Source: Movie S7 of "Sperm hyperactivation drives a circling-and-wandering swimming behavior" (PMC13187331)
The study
The authors film cryopreserved, thawed bull sperm in microfluidic chambers 30 µm high, kept at 38 °C, in a Newtonian buffer (TALP) or in TALP made viscoelastic with 1% polyacrylamide (PAM) to mimic mucus. Caffeine is used to induce hyperactivation. They test how sperm swim and how they interact with curved walls and pillars.

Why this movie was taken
It is part of the work on sperm that swim in circles in the PAM fluid and meet a convex circular pillar. Unlabelled cells, phase contrast, single panel; there are no fluorescent markers. Rolling of a sperm about its long axis can be read from changes in the brightness of its paddle-shaped head. The authors' arrows and labels CW and CCW mean clockwise and counterclockwise swimming. The printed label gives TALP + 1% PAM + 6.0 mM caffeine, but the legend mentions only TALP + 1% PAM, so caffeine is uncertain. The clock runs from 00:00 s to 20:30 s (probably about 20.3 s). A scale bar is drawn without a value; the pillar radius is not stated for this movie.

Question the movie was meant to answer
How does a circling sperm move and orient itself before, during and after it meets the pillar?

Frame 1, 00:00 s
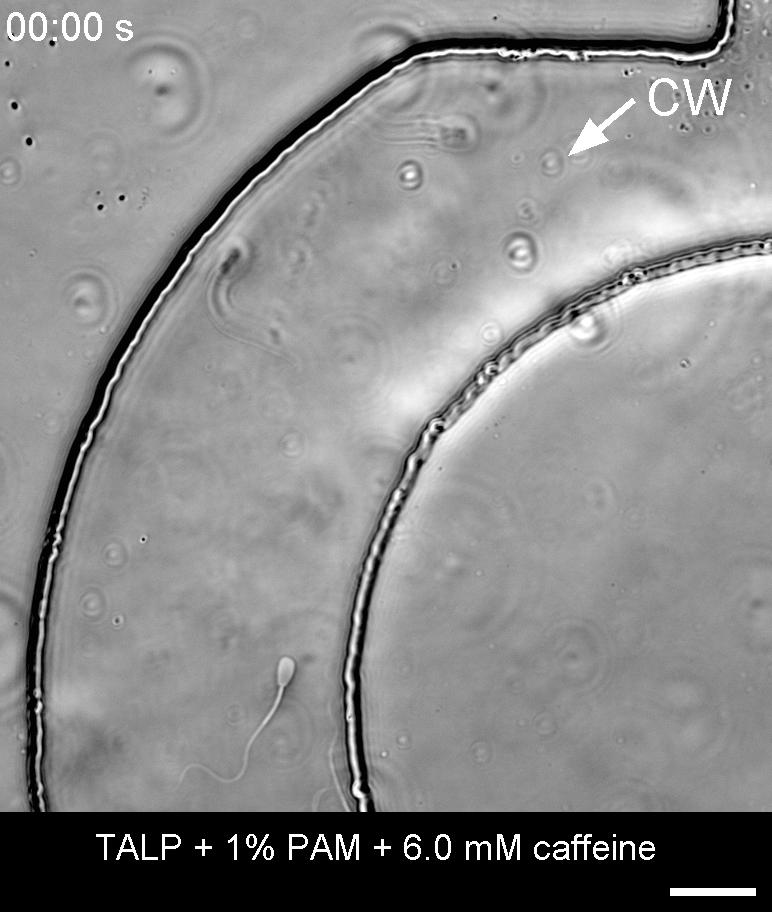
Bull sperm swim here through a shallow channel between a convex pillar and an outer wall, in a polymer fluid that mimics the elasticity of mucus. Each cell has a flat, paddle-shaped head and a flagellum, in which ATP-driven dyneins slide microtubules to send bends toward the tip and push the cell forward. From other work, if the beat is lopsided, a sperm that rolls about its long axis averages out the bias and swims fairly straight, whereas one that stays flat keeps turning the same way and circles. Viscoelastic fluid tends to suppress rolling. Caffeine, if present, would raise cAMP and calcium and make the beat more asymmetric. The experiment asks whether meeting the pillar redirects a circling cell, or rolls it over and so reverses its handedness.

At the start, one sperm near the pillar lies in the focal plane, its bright head seen broad face on and its flagellum thrown into a shallow wave. Another by the outer wall and one farther along the channel are blurred, so they probably lie at other depths. The authors mark clockwise swimming, but the arrow points to fluid with no sharply focused sperm, so the cell it refers to is uncertain. A single frame cannot show circling, rolling or contact with the pillar.

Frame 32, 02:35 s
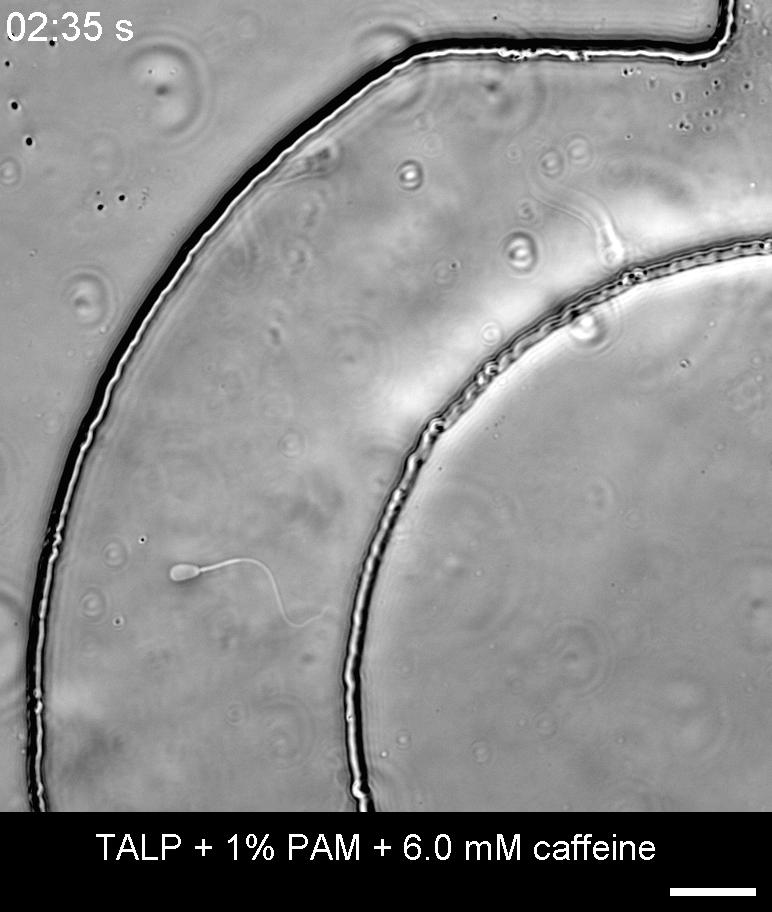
The marked sperm has now been steered by its own turning toward the convex pillar. The blurred cell that swam across the channel is the one that passes the arrow tip, which settles the uncertainty in the earlier note. Its heading swings clockwise through about 60°, and its head ends at or very close to the pillar edge. The steady curve implies a beat biased to one side and little rolling. Its head goes from dark to bright with no repeated flicker, so a change in depth or the pillar's halo may explain this as well as a partial roll.

The in-focus sperm nearer the pillar's side turns the other way, counterclockwise and away from the pillar, its head staying bright and broad face on, so it shows no sign of rolling. Opposite handedness probably reflects which face is up, perhaps on opposite channel surfaces. The third sperm meets the outer wall, slides along it, and then its head begins to veer inward.

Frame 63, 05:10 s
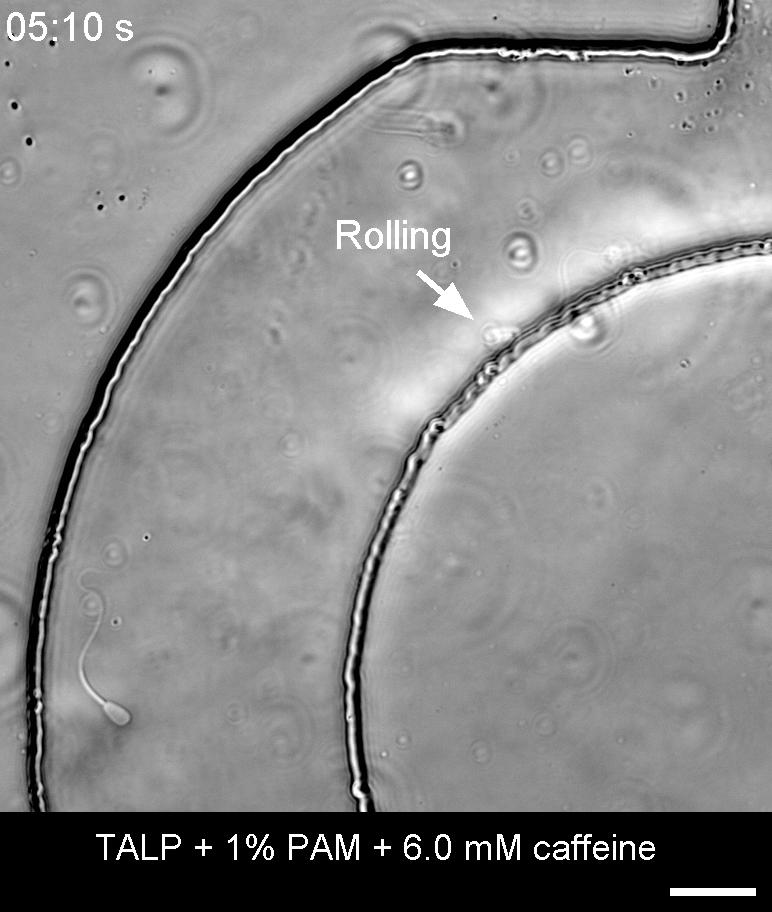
The marked sperm meets the convex pillar head-on, stalls there for nearly a second, and then begins to roll as it turns along the edge. Its clockwise turning continues on contact, so its heading swings from facing the pillar to running along it. Its flat head passes edge-on twice: near 04:00 it narrows and darkens sharply, it then reappears broader, and near 04:45 it becomes a thin sliver pressed to the edge while the midpiece snaps into focus. By 05:10 the head is broad, bright and blurred again, just ahead along the wall. Repeated edge-on views best explain this, supporting the authors' "Rolling" label more strongly than the earlier brightening did, though the focus shift shows that its depth changes too. Probably the vertical wall turns the flat face against itself. Whether the cell has flipped fully and will reverse handedness is not yet visible.

The in-focus sperm serves as a comparison: its path turns counterclockwise through about 115° in 2.6 s, curving away from the outer wall without visible head contact, its broad face showing throughout. The third sperm veers clockwise, carrying its head off the outer wall.

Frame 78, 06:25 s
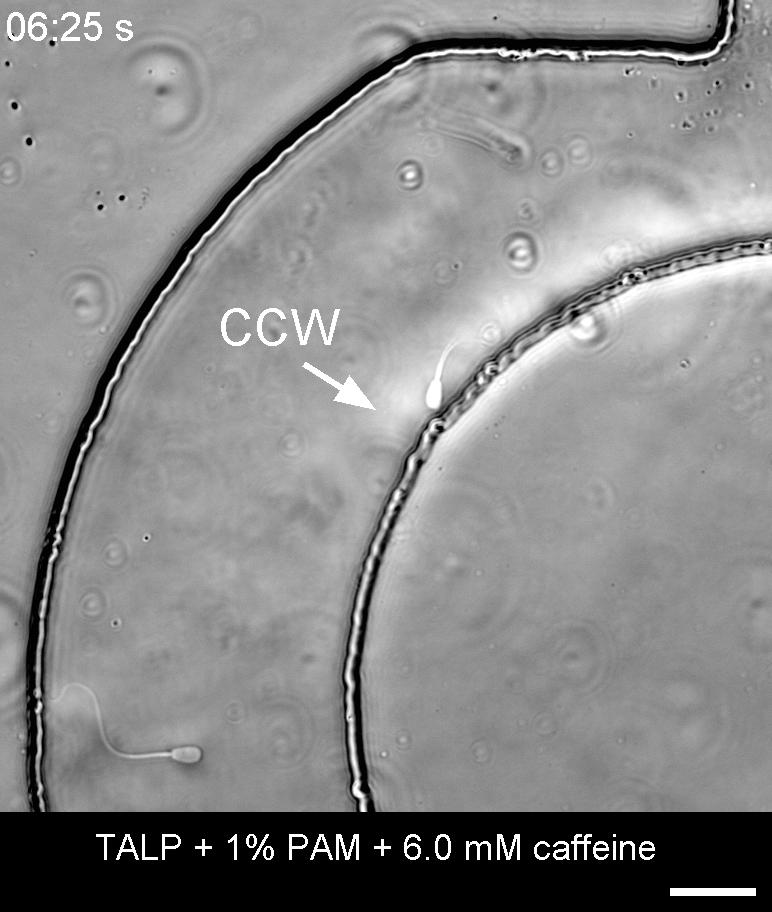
The marked sperm has now rolled onto a flat face, and its turning has reversed from clockwise to counterclockwise. Still turning clockwise, it first starts to leave the pillar: from about 05:35 to 05:50 its head points some 20–40° away from the edge, roughly a head length off it, and stands edge-on as a thin sliver. By 06:00 the head opens into a broad, bright, sharply focused paddle, and its mean heading then swings back by about 40° to point slightly into the pillar. The sliver had already appeared near 04:00 and 04:45. Three edge-on passes would turn the cell over if each were a half-turn, but it may have rocked back in between. The head is clear of the wall as it reverses, so a flipped beat bias explains the turn better than steric contact, though each beat also wags the head. In other work, infrequent rolls switch bull sperm between clockwise and counterclockwise paths (PMC8387022).

The comparison sperm keeps turning counterclockwise, face-on. The marked cell now shares its focus and handedness, which strengthens the idea that the face turned up sets the direction, and it may also have changed surface. The third sperm yaws strongly with each beat while drifting away from the outer wall.

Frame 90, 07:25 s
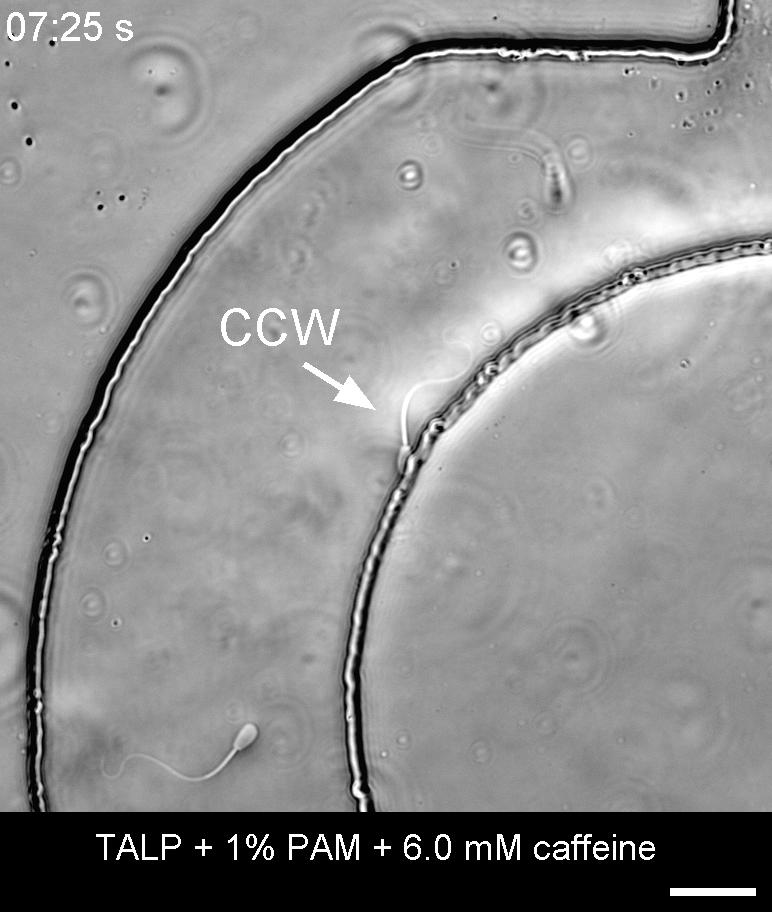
The marked sperm is now held against the pillar by its own reversed turning. With the pillar on its left, a counterclockwise bias keeps steering the head inward. The head meets the edge by about 06:35, then slides along it by roughly two head lengths, its heading rocking between near-parallel and about 20° into the wall as the convex surface curves away. This supports a real reversal, because a cell still turning clockwise should have peeled off. The flagellum beats in wide bends on the fluid side, so thrust probably continues while contact limits turning. The head dims and narrows at the wall, which could mean a renewed tilt, but the edge's optical halo could also hide it, so a second roll is not established.

The comparison sperm, touching nothing, still curves counterclockwise, face-on, and now heads obliquely toward the pillar. The third sperm yaws with each beat, but its average heading drifts clockwise, bringing it toward the pillar.

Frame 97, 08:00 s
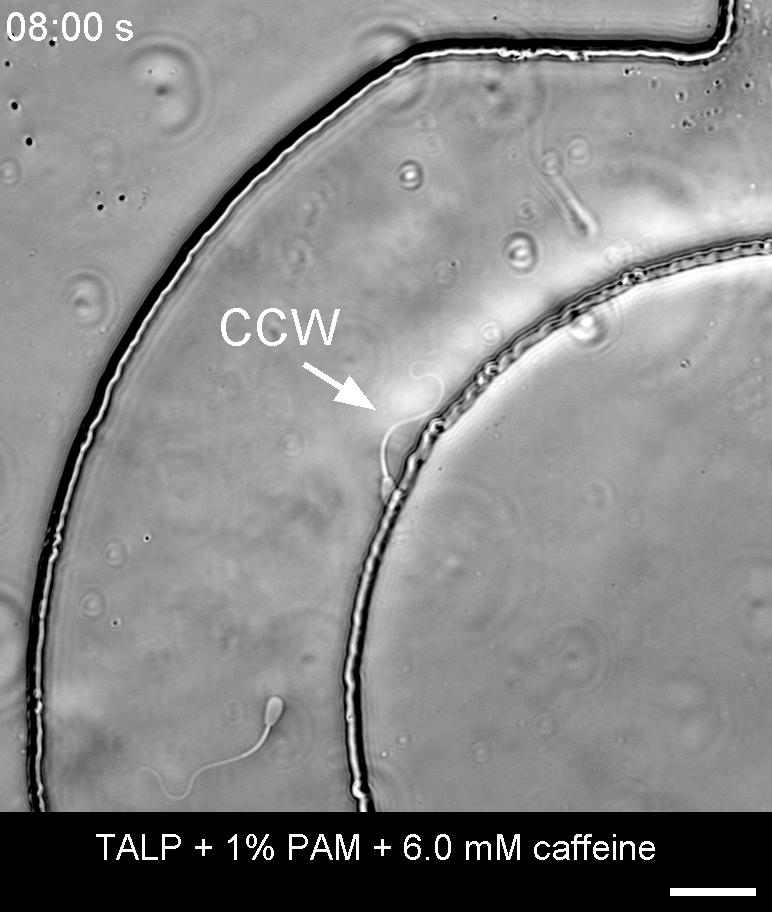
The pillar is acting as a guide for the marked sperm: its counterclockwise bias keeps pressing the head inward while thrust from the flagellum moves it along the wall. The head advances a little over one more head length and never leaves the edge, and it ends pointing slightly into the pillar rather than tangentially. Because the convex surface falls away ahead of it, staying in contact requires this inward steering, so the reversed handedness seems to have lasted. The head rocks with each beat, but its paddle outline keeps reappearing beside the wall. The earlier dimming was therefore at least partly optical halo, and no second roll is evident.

The marked and comparison cells repeat their waveform about every third of a second (the clock rolls over after 55, so its last digits are sixtieths), and the third sperm about every half second, though faster beats could be undersampled. The comparison sperm, face-on, still turns counterclockwise. The third sperm keeps approaching the pillar, but over so short a time its earlier clockwise drift is no longer apparent.

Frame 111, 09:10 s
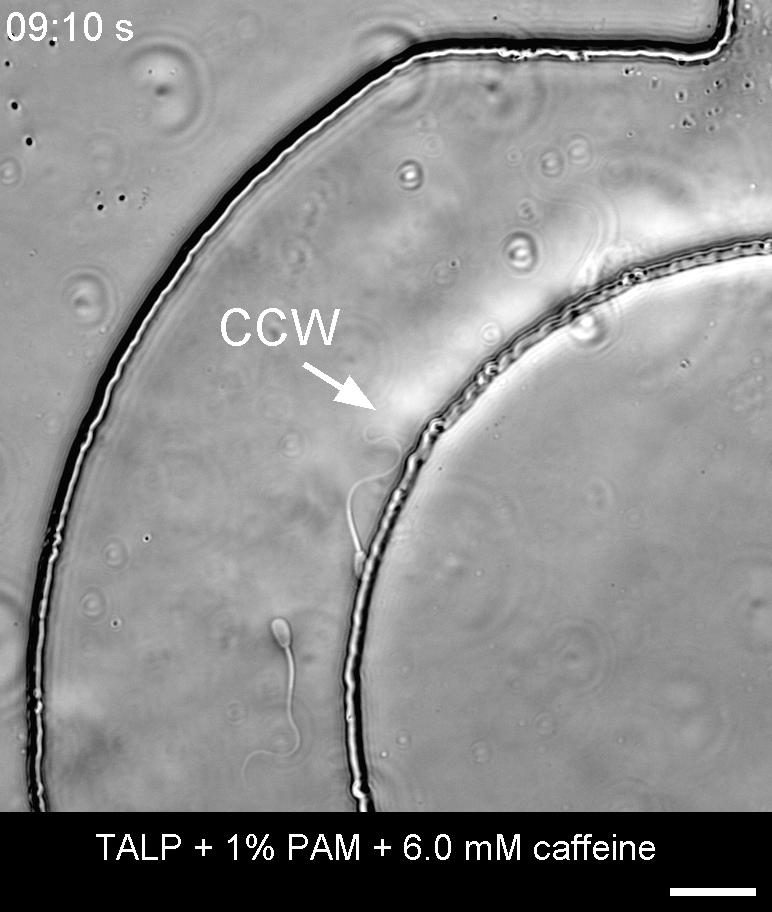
The marked sperm keeps following the pillar because its counterclockwise bias keeps turning it inward as the convex wall falls away. Its head travels about two and a half more head lengths along the edge without peeling off, while the flagellum keeps sweeping broad bends on the fluid side. The head rocks with each beat but keeps a paddle-like outline where it is visible, giving no sign of another full roll. It covers roughly the same distance as the freely swimming comparison cell, so wall contact redirects it without an obvious cost in speed.

The comparison sperm turns away before reaching the pillar: at matching beat phases its head swings about 50° counterclockwise in one second, close to its earlier rate. It therefore circles by its own beat asymmetry, with its head face-on and no roll visible.

The third sperm reaches the pillar's edge region and blurs further, probably by changing depth, though the edge halo hides whether it touches or rolls.

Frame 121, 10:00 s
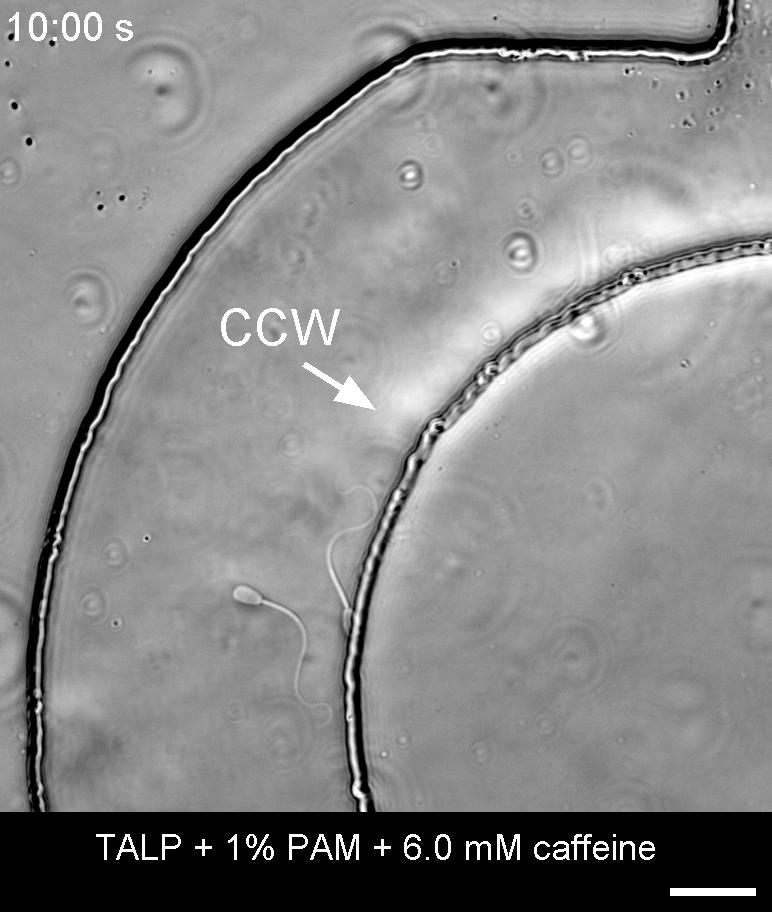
The pillar is now holding the marked sperm to a much gentler turn than its beat would probably produce in open fluid. The cell slides about two more head lengths along the edge, while its heading rocks between near-parallel and slightly into the wall with each beat. Following the convex surface needs a turn of only about 7–10° here. The comparison sperm, with no wall, turns about 30° counterclockwise in two thirds of a second, on a circle about five times tighter than the pillar. If the marked cell has a similar bias, it oversteers, and contact turns the excess into inward pressure that keeps it attached.

Its head looks narrow at the end, but was broader moments before, so the edge or beat-linked rocking explains this without another roll. The comparison sperm stays face-on and now heads toward the outer wall. The third sperm also slides along the pillar edge, in the same direction, by about one and a half head lengths. Its blur and the edge halo hide whether it rolls.

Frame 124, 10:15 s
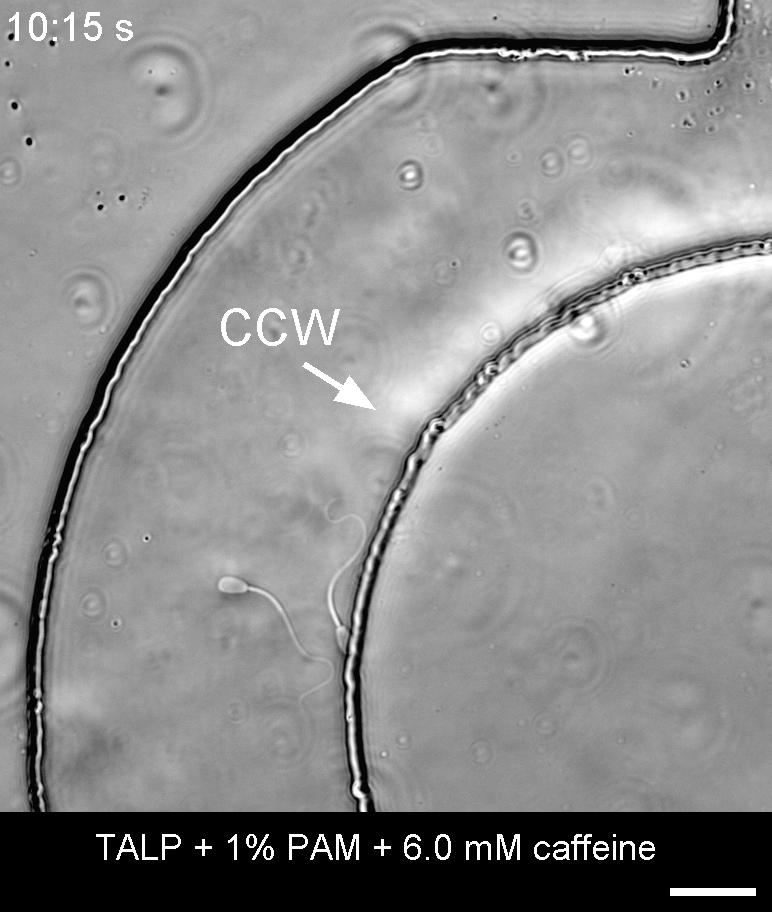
The marked sperm passes a bend along its flagellum from the middle region to the tip, pushing back on the fluid while its head slides forward along the pillar by less than one head length. This quarter second covers most of one beat. The bend bulging away from the wall shifts tipward, and a new one on the same side has formed just behind the head by the end. The old bend slips back through the fluid about two to three times as far as the cell advances, as expected when thrust comes from drag.

As the new bend forms, the head pivots to point into the wall and its paddle outline reappears. The narrow outline at 10:00 therefore reflected the edge or beat-linked rocking, with no new roll and the counterclockwise orientation retained.

The comparison sperm stays face-on and wags, so its net turn cannot be judged within one beat.

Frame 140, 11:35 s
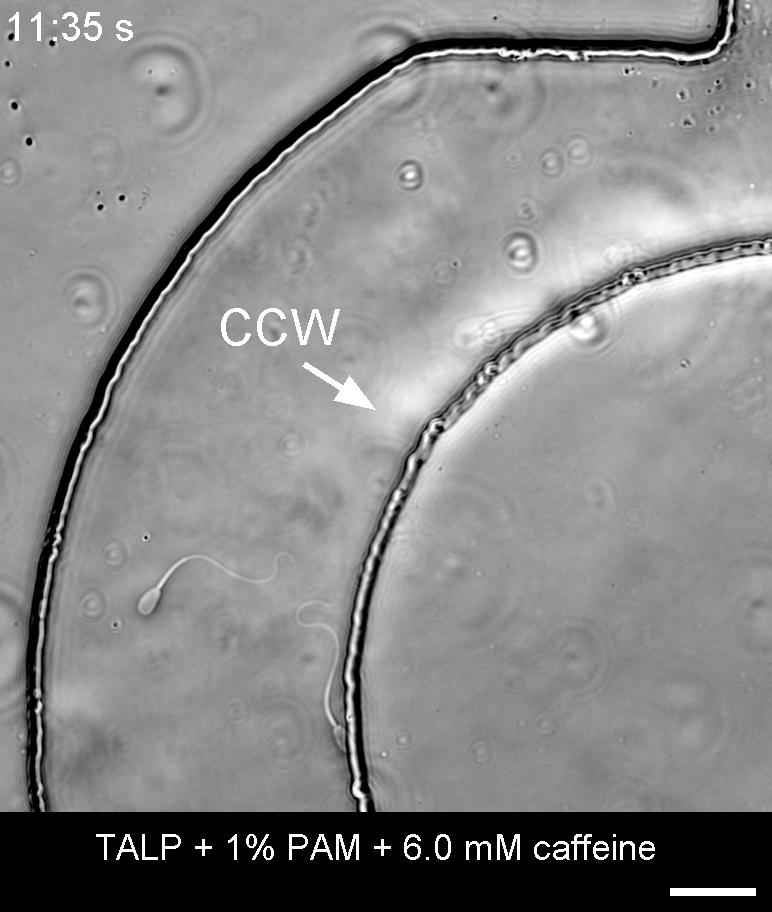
The pillar continues to guide the marked sperm. Its head advances about three head lengths along the edge and still points slightly into the wall, so the counterclockwise bias gained after the roll is lasting. Its direction changes only about 10–15° over four beats. The untouched comparison sperm turns roughly 55° in the same time, swinging from facing the outer wall to heading obliquely along it. This strengthens the oversteering idea: contact appears to restrain the turn rather than abolish the beat's asymmetry. Neither cell shows another roll.

The two flagella cross in projection as the cells pass, both in focus and so at similar depth. Each keeps its waveform and course, so any fluid coupling or brief touch is too weak to redirect them.

Farther back, the third sperm slides a further two head lengths along the pillar, and its blurred head then emerges beside the edge, beginning to point away from it. With the pillar on its left, its earlier clockwise bias would carry it off in this way. Its rolling remains unreadable.

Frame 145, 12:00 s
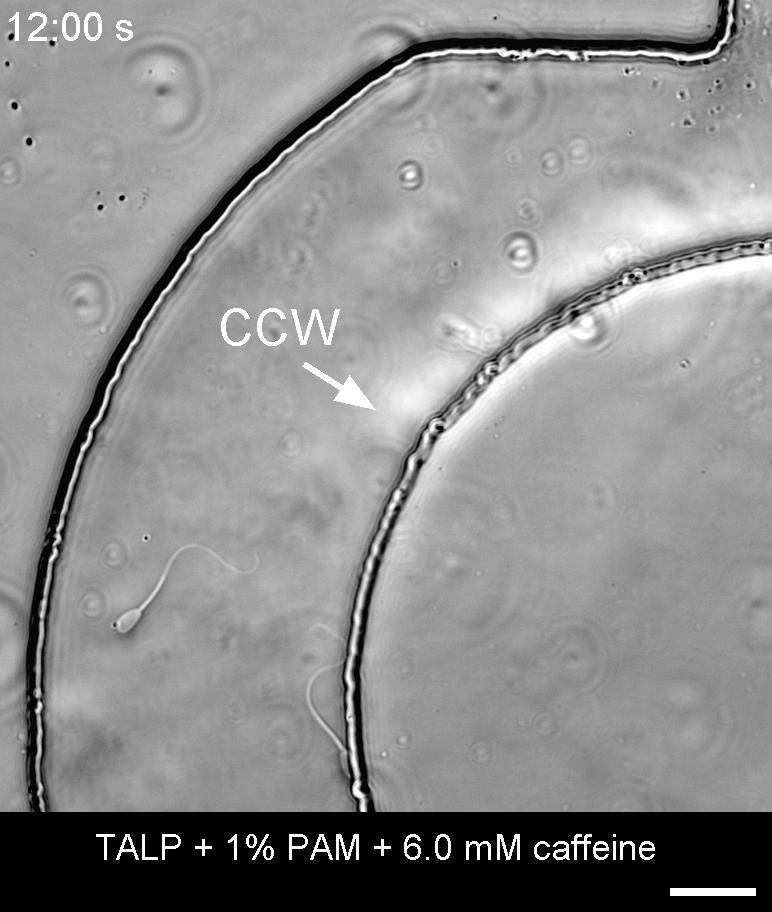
The marked sperm completes slightly more than one beat and stays attached to the pillar. At matching beat phases its head moves about two-thirds of a head length along the edge per beat, with no new roll. Its head runs near-parallel to the wall as one bend passes tipward, then points inward as the next forms. Where its flagellum swings inward, that bend reaches the edge, at least in projection, while the opposite bends spread into the fluid. In other work, this kind of flagellar spacing tilts sperm heads into walls, so it probably adds to the inward steering that I credited mainly to the counterclockwise bias.

The comparison sperm, face-on and untouched, turns about 10–15° counterclockwise per beat, near its earlier rate, and advances a similar distance.

The third sperm's blurred head moves outward from the pillar edge while the wall curves away on its left, as a cell still biased clockwise should. Reaching the pillar therefore need not lead to lasting attachment.

